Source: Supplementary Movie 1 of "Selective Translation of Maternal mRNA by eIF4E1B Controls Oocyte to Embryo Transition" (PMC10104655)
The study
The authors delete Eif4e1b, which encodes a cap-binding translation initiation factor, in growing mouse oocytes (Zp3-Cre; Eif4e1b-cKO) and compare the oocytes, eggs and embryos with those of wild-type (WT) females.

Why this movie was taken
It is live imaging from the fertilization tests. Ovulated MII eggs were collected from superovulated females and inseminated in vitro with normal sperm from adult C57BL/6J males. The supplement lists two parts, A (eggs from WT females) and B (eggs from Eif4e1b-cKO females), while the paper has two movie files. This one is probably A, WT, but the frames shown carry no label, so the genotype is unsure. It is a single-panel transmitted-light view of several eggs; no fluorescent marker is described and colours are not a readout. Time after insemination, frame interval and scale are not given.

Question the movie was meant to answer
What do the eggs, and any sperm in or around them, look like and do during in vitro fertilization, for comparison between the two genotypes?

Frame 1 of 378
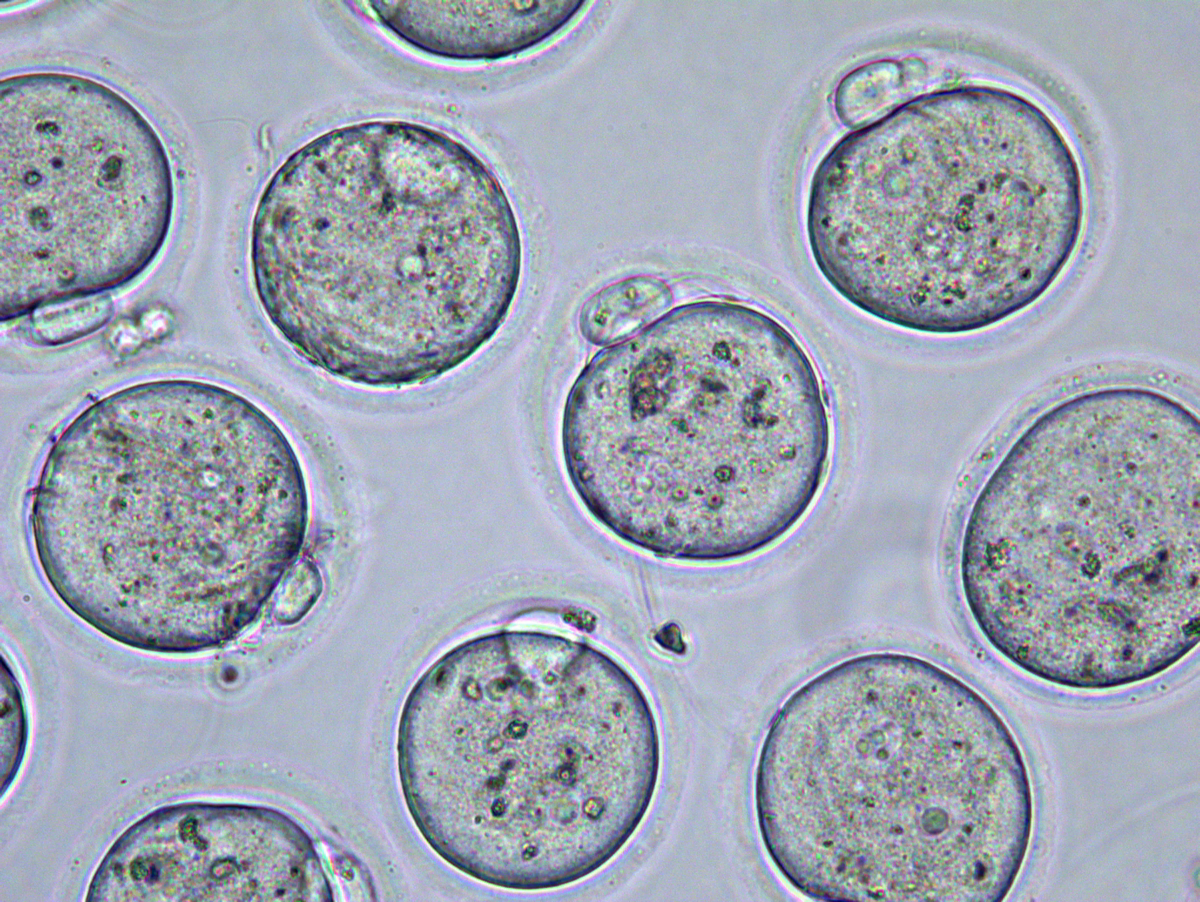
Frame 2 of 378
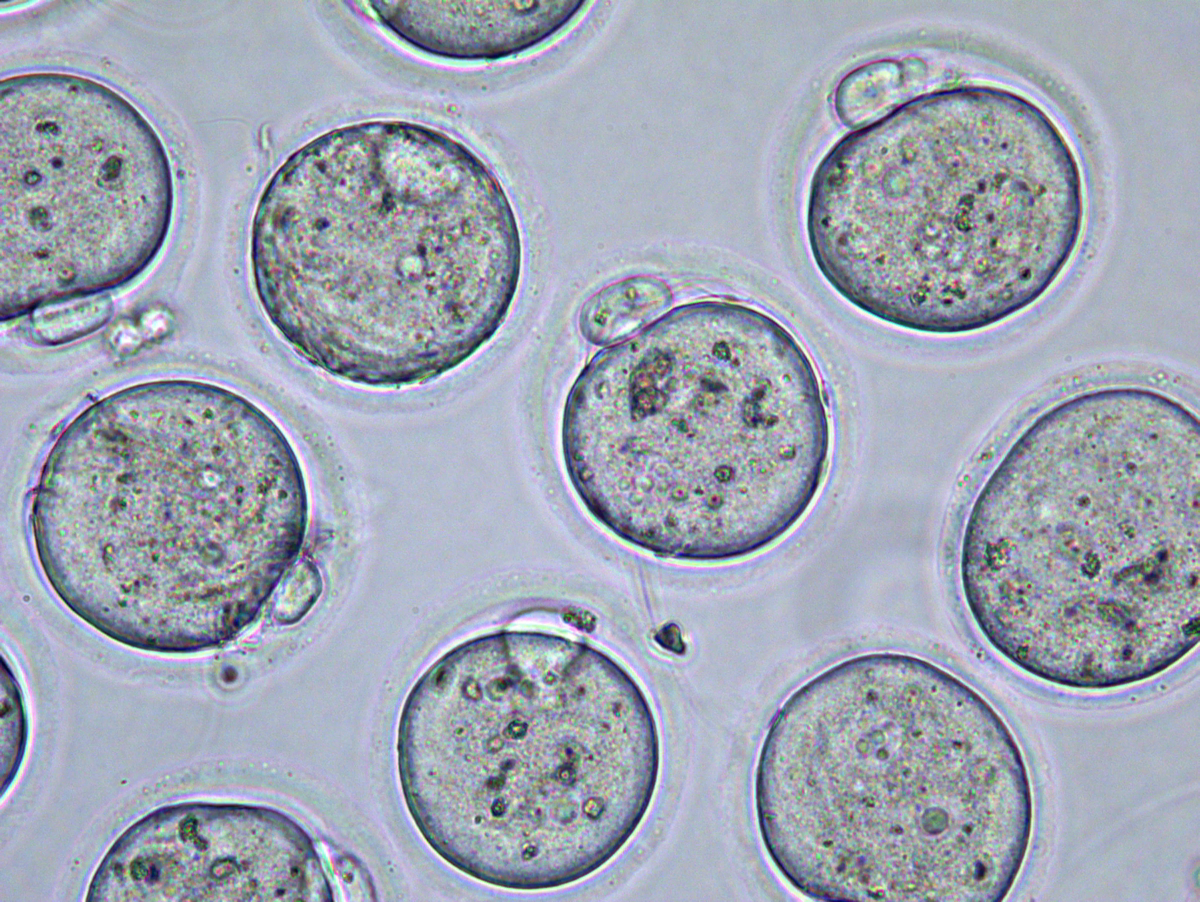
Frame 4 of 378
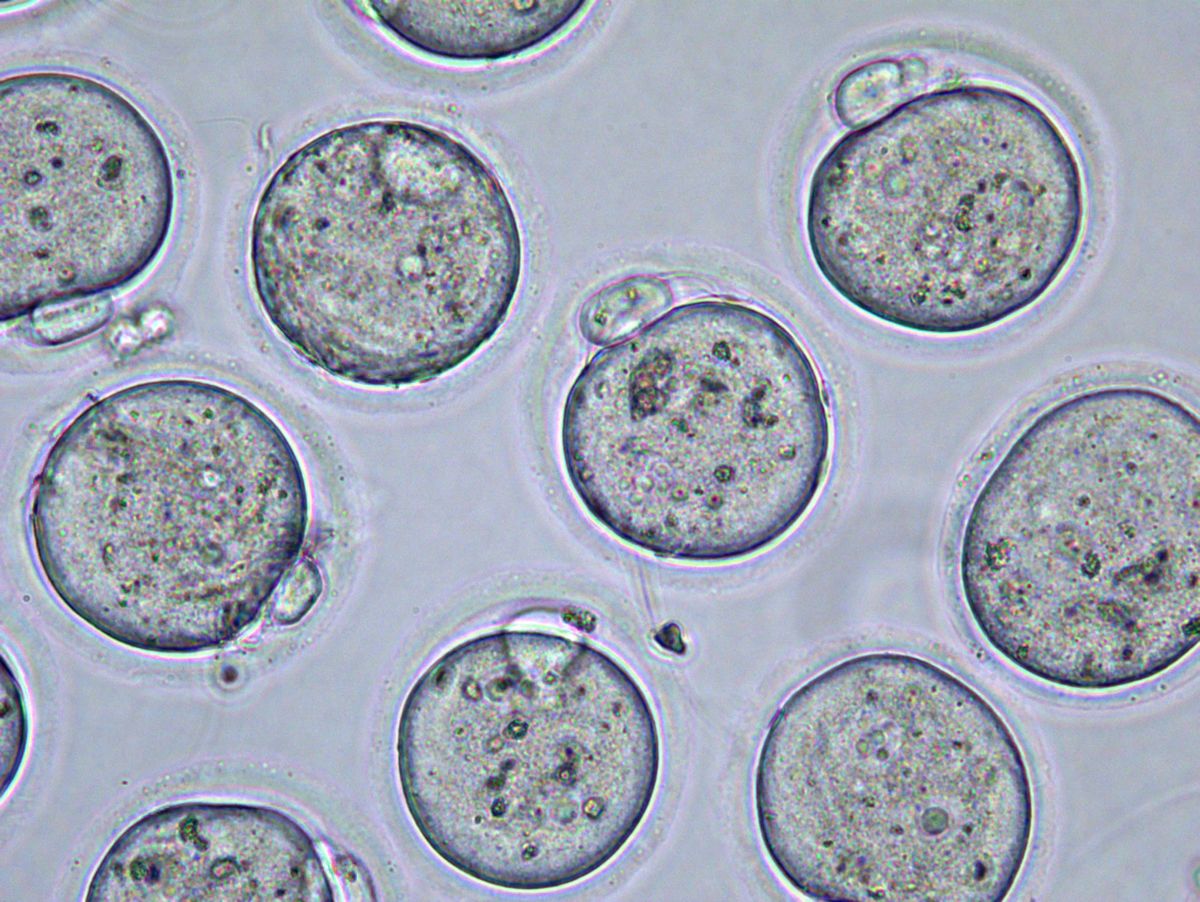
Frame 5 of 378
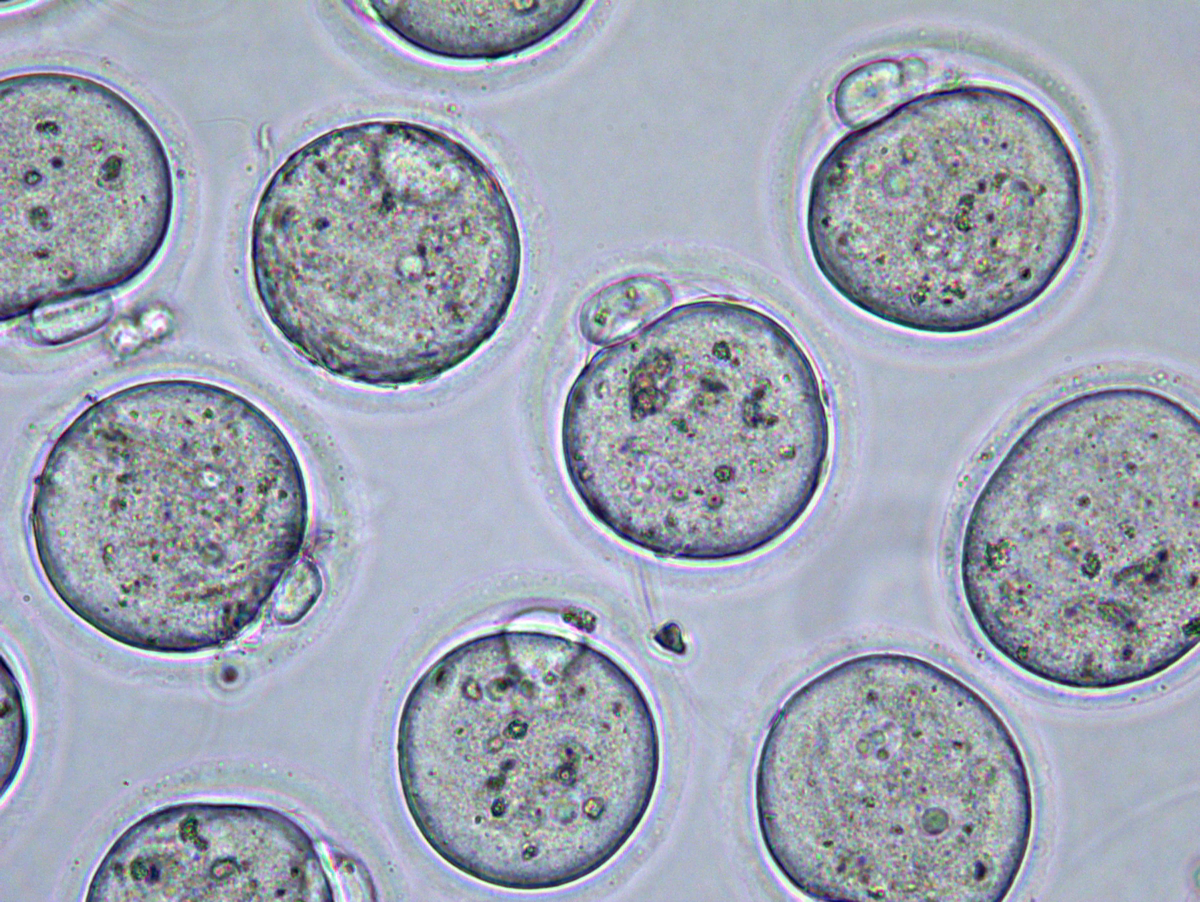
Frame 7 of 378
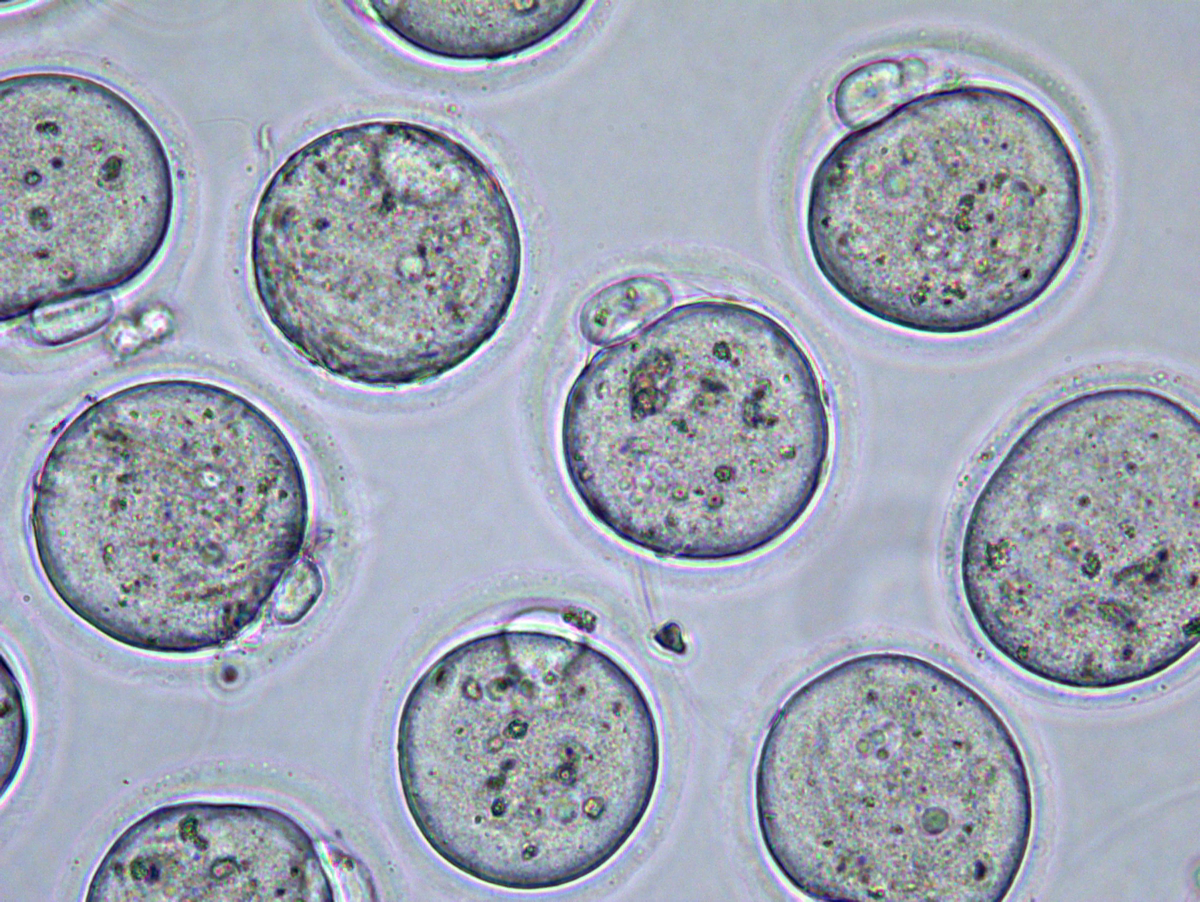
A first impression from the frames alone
Motile sperm lie inside the zonae, but almost none are bound outside or swimming free. Seen: tails beat under the zona in several eggs, while the zonae look nearly bare and nothing swims between eggs. Known: after cortical granule release, ovastacin cleaves ZP2 and new sperm no longer bind the zona; washing also removes loosely attached sperm. Inference: the bare zonae could mean these eggs have already released cortical granules, so the trapped sperm may be supernumerary sperm in activated eggs, not evidence of failed fusion. That would change how the cKO phenotype is read.

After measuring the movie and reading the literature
Sperm beat inside egg coats, almost none outside
In five of ten mouse eggs sperm beat inside the egg coat while the coats and open fluid are almost free of sperm, but the paper's other movie is about as clean outside, so this cannot show whether the eggs were already activated.

What went against me first. The full IVF Methods name no wash or transfer before filming, so the handling explanation rests on inference. The other movie's fluid is not empty: out-of-focus particles drift in it, a moving pair near the lower edge is unidentified, and one egg has a tiny active patch that could be a single sperm. None of the staining or binding tests can be run on these files.

What is seen. In five of ten scored eggs of the main movie, patches beneath the zona move strongly; four of the other five show none and one, cut by the frame edge, a trace. In three of the five a beat-like rhythm near 0.17-0.22 cycles per frame stands out; in two the motion is irregular. The field is stable to 0.2 px. Outside, the zona ring is quiet apart from places beside polar bodies. Fluid events trace to a speck, a debris pair and a clump, and a pasted moving sperm head would have been seen at full or half contrast. One still sperm at a zona and one clump with tail-like fibres remain. Only a fifth of the frame is scored fluid, in one plane.

Comparison. The other movie has no large moving patch in ten eggs and nearly bare zonae. So bare zonae are seen with and without trapped sperm. That does not separate washing from a zona block, because WT eggs would be fertilized. The five-of-ten count resembles the reported cKO rate (51%, WT about 1%), so this movie is probably the mutant, against the assumed label; inference.

What is untested. The trapped sperm are the source paper's phenotype: few cKO eggs are fertilized, sperm accumulate, and CD9 is reduced. Why the outside is bare is not shown. Handling is my preferred cause, since a zona block would not clear the fluid. The reader's idea stays open: in the nearest paper opened, PMC12894720, zona sperm fall away after fusion but not after penetration alone, and fertilized eggs often hold extra sperm; but there too eggs are washed before scoring. I give cortical granule release about 25% as the main cause in the five eggs, and 15% to its consequence, that some have fused already and accumulation overstates failed fusion.

Verdict. Observation confirmed for one movie; interpretation cannot be told from it. What is new is a remark on bare zonae, without a tested meaning.

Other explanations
1) Eggs already activated, ZP2 cleaved, trapped sperm supernumerary: about 25% as main cause of bare zonae in the five sperm-filled eggs. For: zona sperm fall away over about 1 h after fusion, while penetrated unfertilized eggs keep theirs, and extra PVS sperm are frequent in fertilized eggs in vitro; no wash stated. Against: does not empty the fluid; most cKO eggs are not fertilized and WT rarely hold multiple sperm. Pronuclei and second polar bodies could not be scored. 2) Premature granule leakage, about 5%: should have hindered the entry that did occur. 3) Sperm missed by focus or contrast, about 5%: in-focus swimmers detectable, out-of-plane ones not. 4) Outside sperm detached or settled elsewhere with time, about 5%: untested, time after insemination unknown.

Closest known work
Nearest, opened in passages: PMC12894720, WT mouse IVF: several PVS sperm in fertilized and unfertilized eggs, zona sperm lost after fusion but not after penetration alone. Same: trapped sperm. Differs: timed, zona counts, washing stated, no mutant. Source PMC10104655 (opened in passages): same PVS accumulation, bare zona not discussed. PMC5293279 (opened in passages): ovastacin cleaves ZP2 and stops binding; differs: fresh-sperm challenge with a wash control. Abstracts only: PMC7093486 and PMC7696028, sperm-side mutants with PVS accumulation. Left as new: only the remark that zonae are bare around sperm-filled eggs, without a tested meaning.

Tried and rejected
Drift as source of motion: rejected. Encoder pulses: regular in the other movie, but patches are local and there are none as large in that movie. In-focus swimmers missed: rejected at full and half contrast. Fluid events in the main movie: three debris objects. Fluid events in the other movie: mostly zona edges that the hand-set mask failed to exclude and drifting out-of-focus spots; its event maximum is 20.8 and its scored fluid only 11%, so my first wording 'just as clean' is softened. Another mouse Eif4e1b paper on zona binding: none found in searches.

